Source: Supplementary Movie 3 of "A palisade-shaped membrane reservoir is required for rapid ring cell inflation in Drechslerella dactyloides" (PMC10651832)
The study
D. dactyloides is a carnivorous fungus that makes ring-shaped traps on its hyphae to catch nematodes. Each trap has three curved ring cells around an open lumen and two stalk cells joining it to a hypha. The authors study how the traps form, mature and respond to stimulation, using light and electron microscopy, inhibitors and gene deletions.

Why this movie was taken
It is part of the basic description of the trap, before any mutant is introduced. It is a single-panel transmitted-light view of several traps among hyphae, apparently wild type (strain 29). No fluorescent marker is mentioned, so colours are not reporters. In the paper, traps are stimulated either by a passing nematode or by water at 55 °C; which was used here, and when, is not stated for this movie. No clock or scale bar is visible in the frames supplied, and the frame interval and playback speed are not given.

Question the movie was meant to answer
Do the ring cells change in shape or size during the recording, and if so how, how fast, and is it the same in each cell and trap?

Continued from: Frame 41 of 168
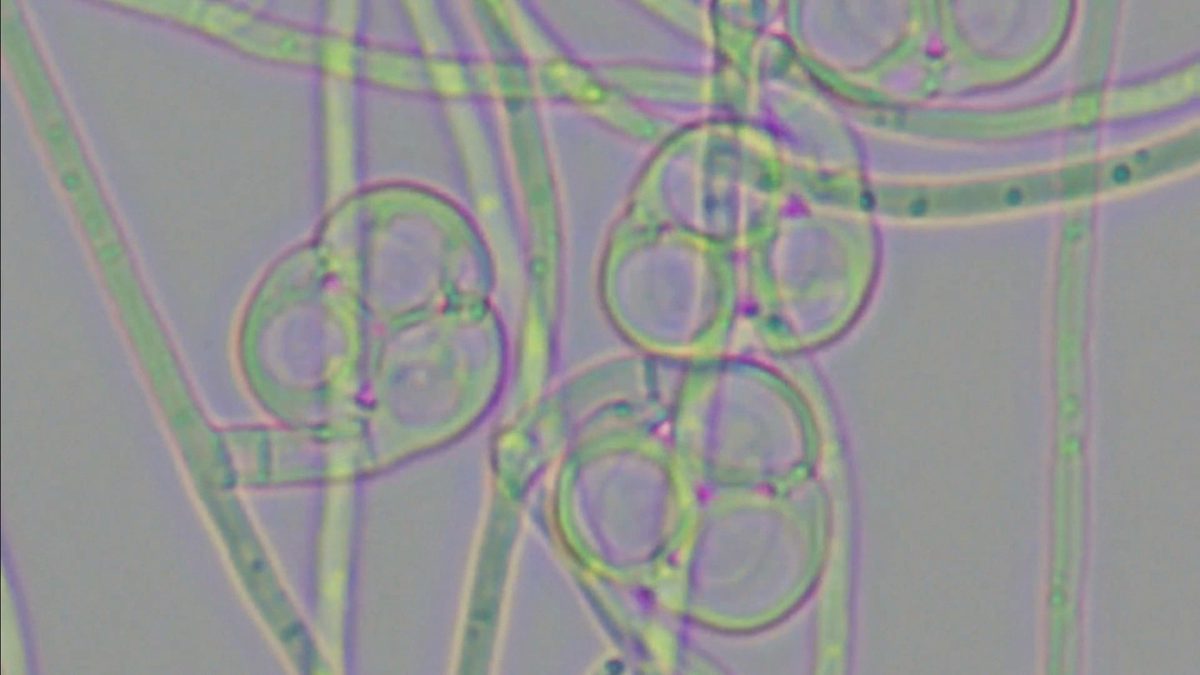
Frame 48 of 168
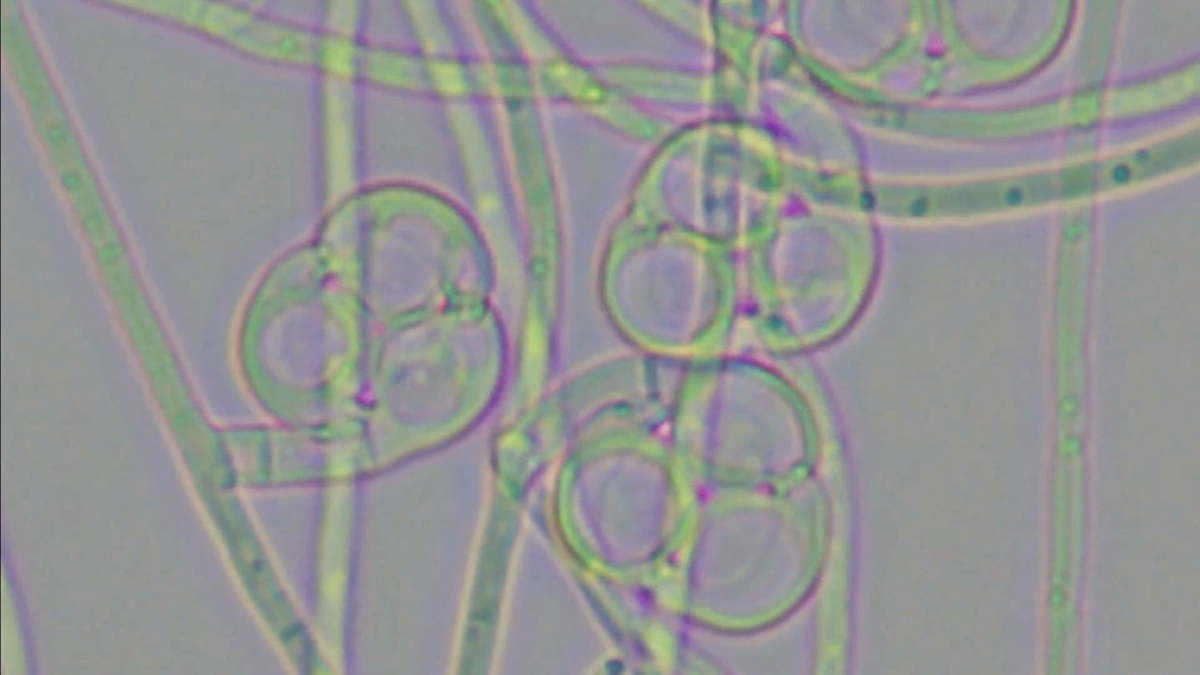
The ring cells stay inflated, with no visible change in any trap: outer contours, septal notches, seams and the clear compartments inside the cells all keep their shape, while stalks and hyphae stay narrow.

This is probably another held image rather than a physiological pause. A small granule inside the clear compartment of the leftmost trap's stalk-side cell stays exactly in place, whereas a loose particle in watery vacuole sap would be expected to jiggle. The interval therefore cannot show whether water entry has stopped or whether the presumed vacuoles are still fusing.

The small changes at frames 25, 33 and 41 are probably separate samples of one gradual process rather than separate bursts. Their even spacing need not mean regular sampling, because the images at frames 9, 14 and 25 came at unequal steps. The rate of slow swelling in seconds therefore remains unknown.

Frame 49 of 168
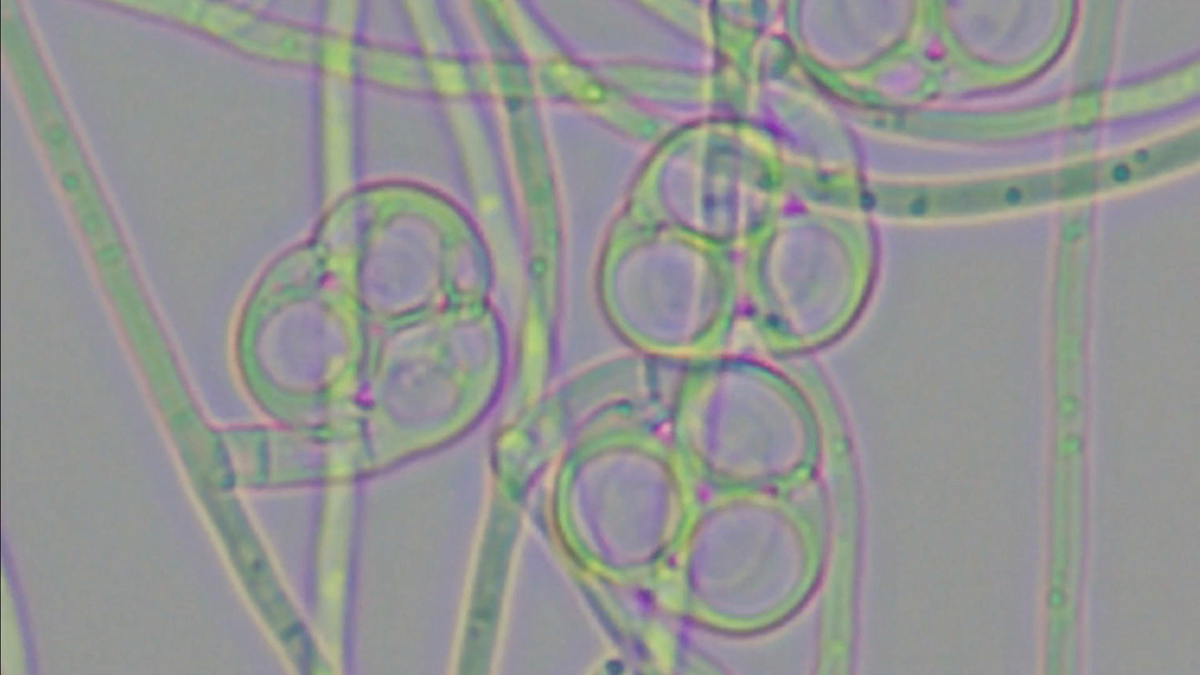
The ring cells are now mainly reorganising inside, with only about 1% further enlargement of each nearly complete trap's outline: their presumed vacuoles round up into single, smooth-edged compartments. In the middle trap, the strand of denser material crossing one cell has gone, leaving one clear sphere. In the lower trap, the two cells that lagged behind the one lying along the stalk now have nearly complete round boundaries, and the leftmost trap's upper cell has gained one too. Vacuole fusion, with membrane tension pulling the merged compartment toward a sphere, would explain this, and cytoplasm would collect in the corners beside the septa. Droplets in the hypha crossing the middle trap stay equally sharp, so refocusing is a weaker explanation.

The leftmost trap's stalk-side cell still holds material within its clear area, so cells progress at different rates even within one ring, although all closed in nearly the same step. Swelling also has outside effects: the hypha beside the lower trap has been pushed aside by about half its width since closure, and its edges look different, probably because it also shifts in depth.

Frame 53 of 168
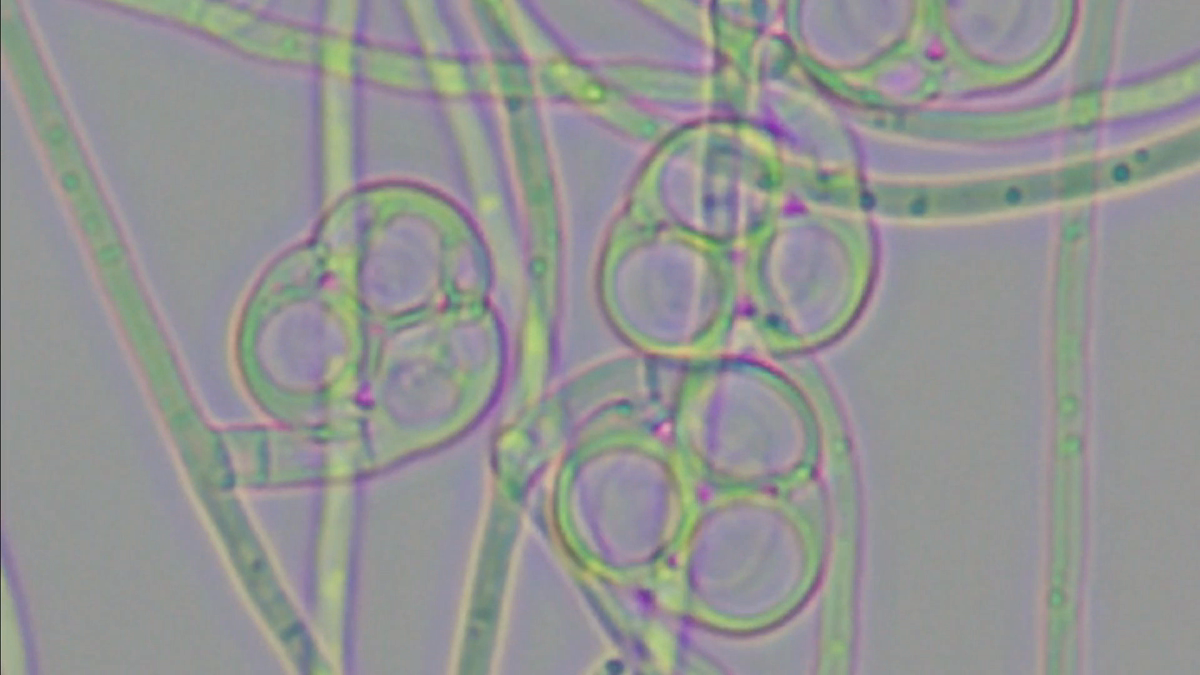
The ring cells show no visible change: outer contours, septal notches, seams and the rounded edges of the presumed vacuoles all match the previous frame. The leftmost trap's stalk-side cell still holds material within its clear area, so it remains behind its neighbours, and no cell slackens or bursts. Hyphal droplets are equally still, so it is probably another held image. It cannot show whether vacuole fusion or water entry has stopped.

The still view does help characterise the compartments. Straight edges, probably of hyphae crossing above or below, show through some of them, notably in the middle trap, whereas the surrounding rim is denser. That fits dilute, uniform vacuolar sap enclosed by a layer of cytoplasm, although a thick, curved cell acting as a lens could also make its centre look clear.

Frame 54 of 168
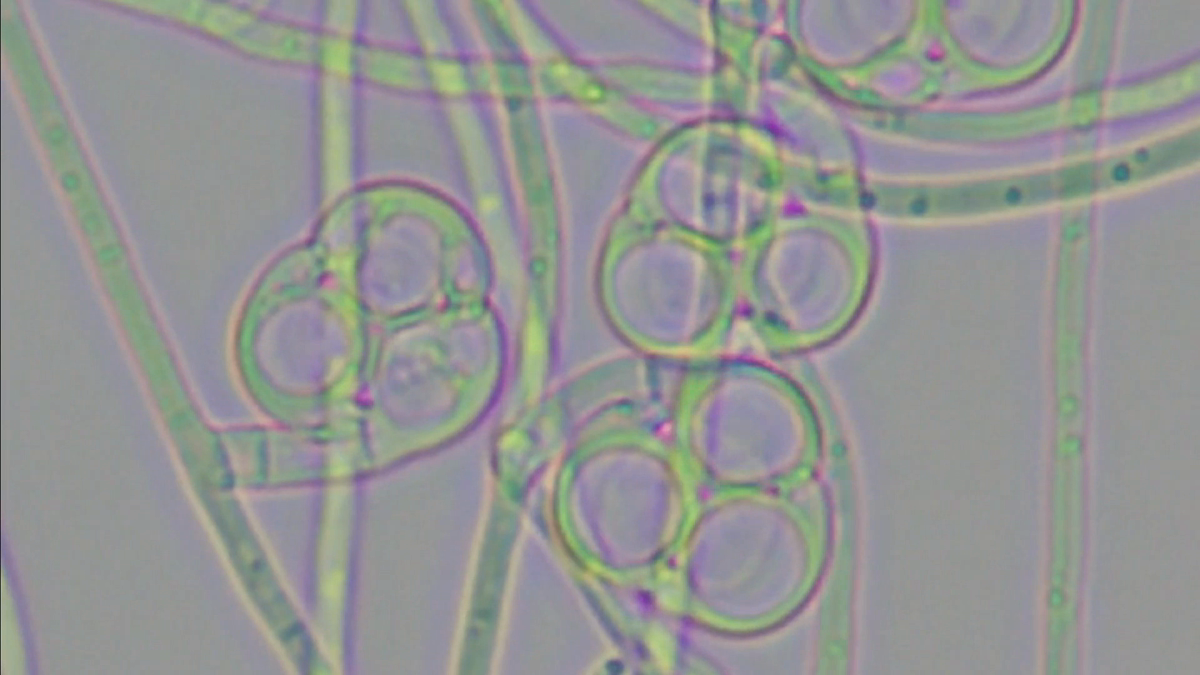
The lower trap's ring cells swell slightly more while their presumed vacuoles keep rounding up. The trap's outline gains about 1%: in the two cells farthest from the parent hypha, the outer walls move a little outward, and one of them now presses closely toward the middle trap. The notch at the septum between them moves much less, which supports the idea that septa anchor the wall while the lobes stretch. The vacuole in the cell nearer the middle trap loses its flattened sides and becomes more nearly circular, as expected if membrane tension and probably water uptake are rounding it.

The leftmost and middle traps gain still less, and the middle trap mainly shifts sideways. Each step since frame 41 has been smaller in the leftmost trap, so its slow swelling appears to be running down. Its stalk-side cell still holds material within its clear area, so internal rearrangement remains unequal among cells.

The hypha pushed aside by the lower trap stops moving outward but again changes in appearance, probably because it settles at a different depth.

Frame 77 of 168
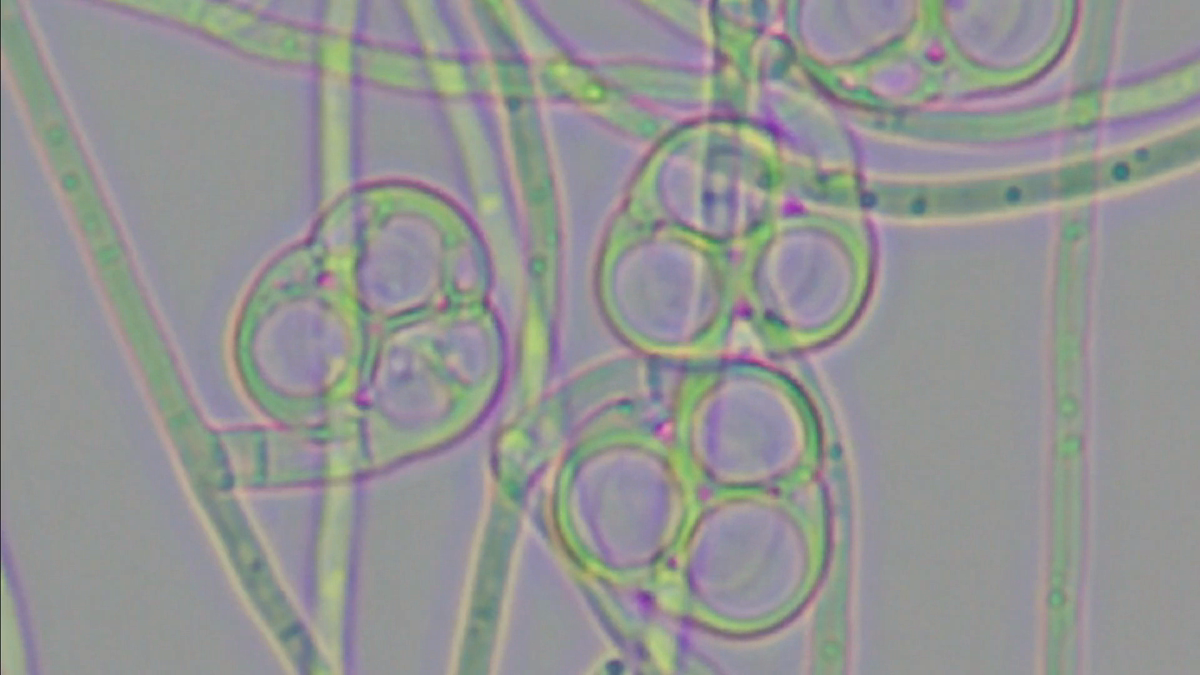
The ring cells have almost stopped swelling, and what continues is internal rearrangement. Outer contours, seams and septal notches hold in every trap, so the stretched walls now probably balance turgor.

In the leftmost trap's lagging stalk-side cell, diffuse material has resolved gradually into sharper strands and granules on the side away from the stalk, leaving a clearer rounded area beside them. This looks like cytoplasmic strands between vacuoles that have not fully merged, though a slight focus change could sharpen them too.

In the lower trap's cell nearest the middle trap, the vacuole's outer side has flattened slightly and the dense rim beneath the outer wall looks thicker. Cytoplasm has probably gathered there and pressed on a soft vacuole. That tempers my last note: rounding is not steady or one-way, and vacuoles can change shape without the cell enlarging.

The other cells' vacuoles hold their shape, and no cell slackens or reopens, so closure is maintained while the interiors differ from cell to cell.

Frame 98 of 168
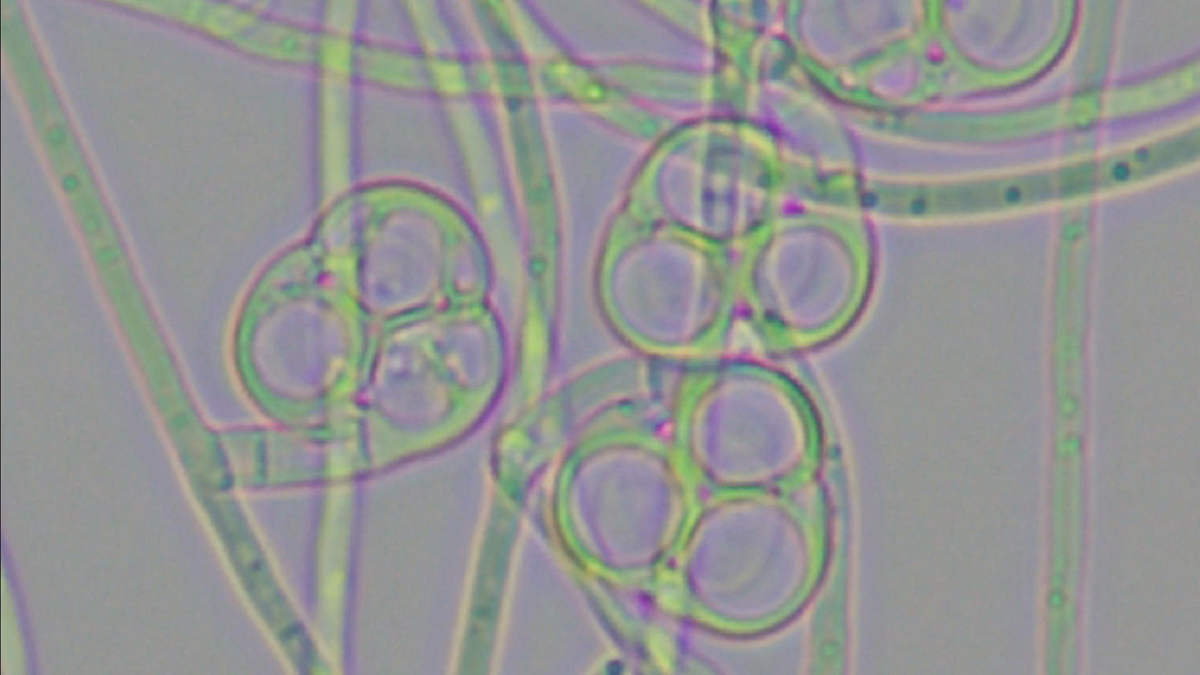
The ring cells have reached a near-steady inflated state: outlines grow by well under 1% across 21 frames, and no seam, septal notch or residual gap visibly changes. Because the previous stretch showed gradual change, this longer stillness fits a real plateau better than the earlier single stills did, though held images cannot be excluded. Wall tension and contact between neighbouring lobes probably now balance turgor, so closure needs no further swelling.

The presumed vacuoles keep their arrangement without all becoming simple spheres. In the lower trap's cell nearest the middle trap, the flattened outer side and thick dense rim persist, so this is probably a lasting arrangement of cytoplasm. The leftmost trap's stalk-side cell keeps its strands and granules.

The leftmost parent hypha, bent toward the ring at firing, now lies back where it was before. The pull of closure was therefore transient, probably because hypha and stalk recoiled elastically once the ring had closed. The hypha displaced beside the lower trap has come only partly back, as expected if swollen lobes still press on it. The movie does not show whether the cells' water came from the medium or through the stalks.

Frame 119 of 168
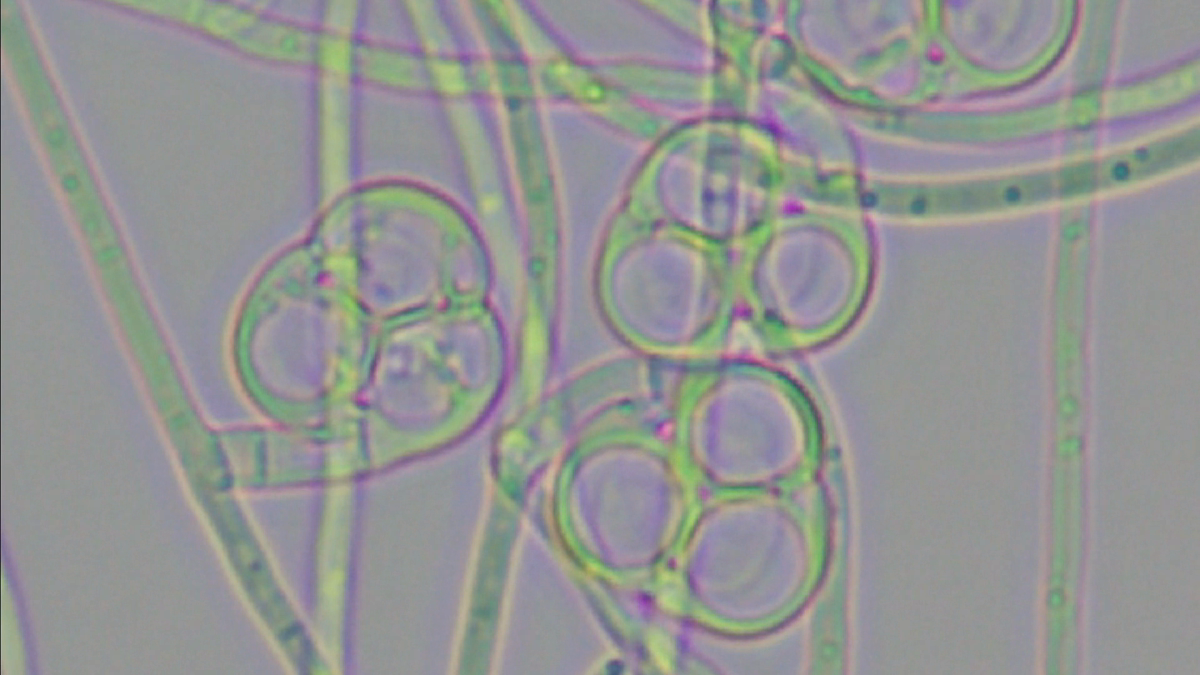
The ring cells hold their inflated shape while the interiors of a few keep remodelling. Outer contours, seams and septal notches stay fixed in every trap, so the volume plateau stands, but the presumed vacuoles have not all settled.

In the leftmost trap's cell farthest from the stalk, the dense strand between the large clear compartment and a smaller one beside it becomes fainter, and the large compartment loses its crisp edge. The ring's third cell, which lies along the stalk's near end, also loses its sharp compartment edge on the lumen side. In the partly visible fourth trap, the partition around a small compartment shortens and breaks up, leaving denser fragments within a broader clear area. Vacuole fusion, with the cytoplasm between vacuoles retracting, probably explains these changes, though strands shifting out of focus could look similar. Because no outline visibly expands, this late fusion seems to redistribute contents rather than drive swelling.

The leftmost trap's stalk-side cell keeps its strands, with only slight shifts, and the middle and lower traps hold their rounded compartments, so remodelling remains cell-specific.

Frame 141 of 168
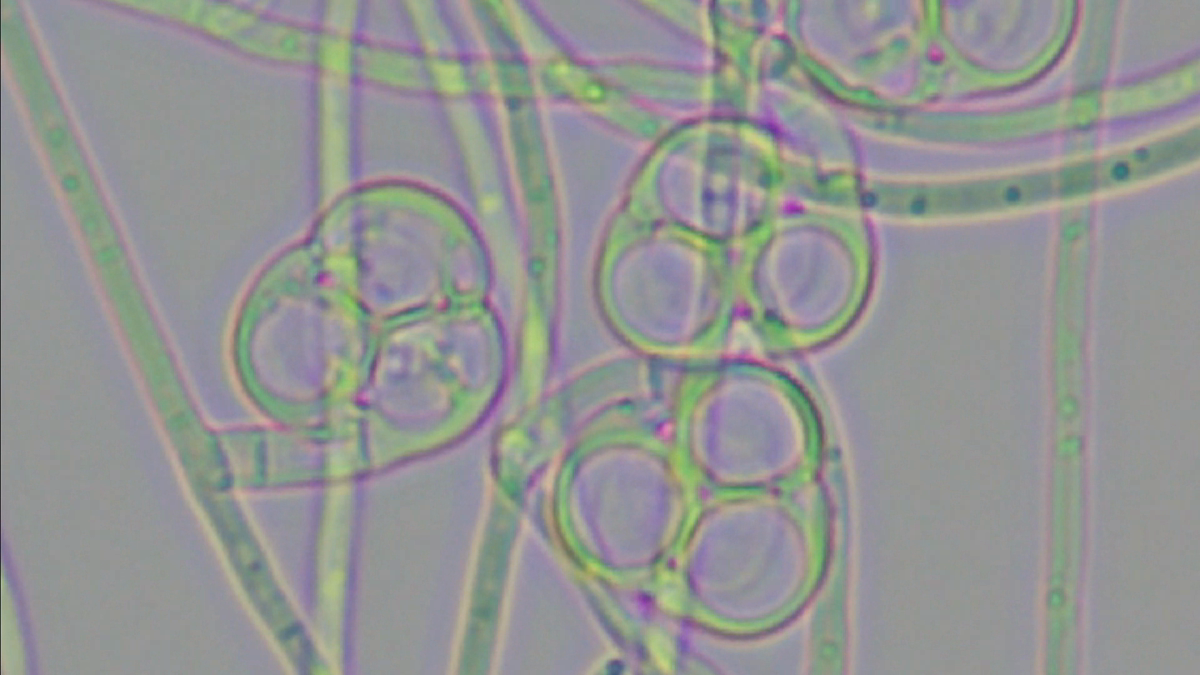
The ring cells hold closure with no visible change in outline: outer contours, seams, septal notches and residual gaps stay fixed in every trap, and no cell slackens, bursts or reopens. This is compatible with the volume plateau, with turgor held by the stretched walls and by contact between lobes.

Remodelling inside has become very local. In the fourth trap's cell with the broken partition, the dense fragments separate further, and a small bright round body appears within the large clear compartment. Further vacuole fusion, with leftover cytoplasm or a droplet rounding up inside, would explain this, though a body moving into focus could look similar. The leftmost trap's interiors hold by comparison: the cell farthest from the stalk keeps its partly cleared strand, and the stalk-side cell keeps its strands and granules. The middle and lower traps keep their rounded compartments.

Hyphal droplets stay where they were, which gives no sign of streaming. Since one interior does change, the stretch is not simply one held image, and the steady outlines are somewhat better evidence for maintained closure. They cannot show whether the cells are alive.

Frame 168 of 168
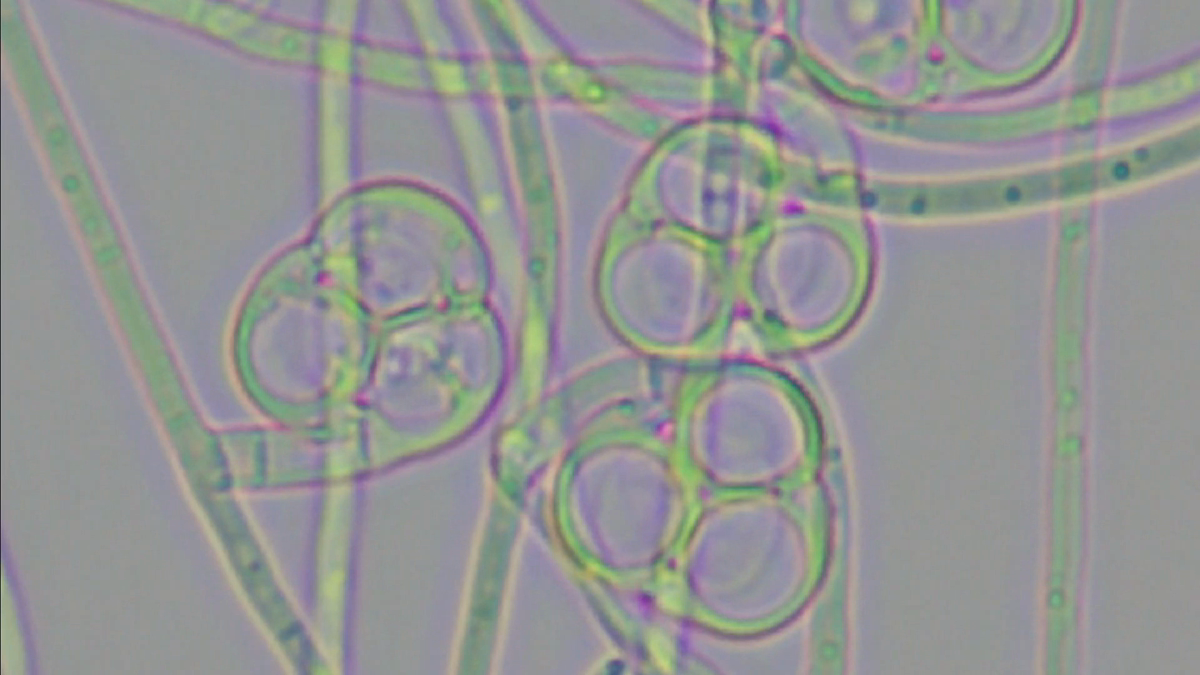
The ring cells stay inflated to the end of the recording, with outer contours, seams and septal notches unchanged and no cell reopening. The leftmost trap's stalk-side cell keeps its strands and granules, and the presumed vacuoles in the middle and lower traps keep their rounded shapes. Only the fourth trap's remodelling cell changes clearly, as its partition breaks into rounder fragments and the bright body beside them grows. The stretched walls and contact between lobes probably still balance turgor, although unlabelled light cannot show whether the cells are alive.

Taken together, the movie shows every ring cell that can be followed enlarging, mostly into the lumen, in a nearly shared fast step. Slow swelling then adds only a few per cent to the traps' outlines before a plateau, while interiors remodel differently from cell to cell. Stalks and hyphae do not swell, but some are moved: the leftmost parent hypha is pulled toward its ring and springs back, and a hypha beside the lower trap is pushed aside. A shared stimulus, probably heat, best explains the near-synchrony, but the unknown frame interval and held images leave the closure speed and any firing order unresolved. Closure persists with no worm present, so the swollen state does not need prey to hold it.

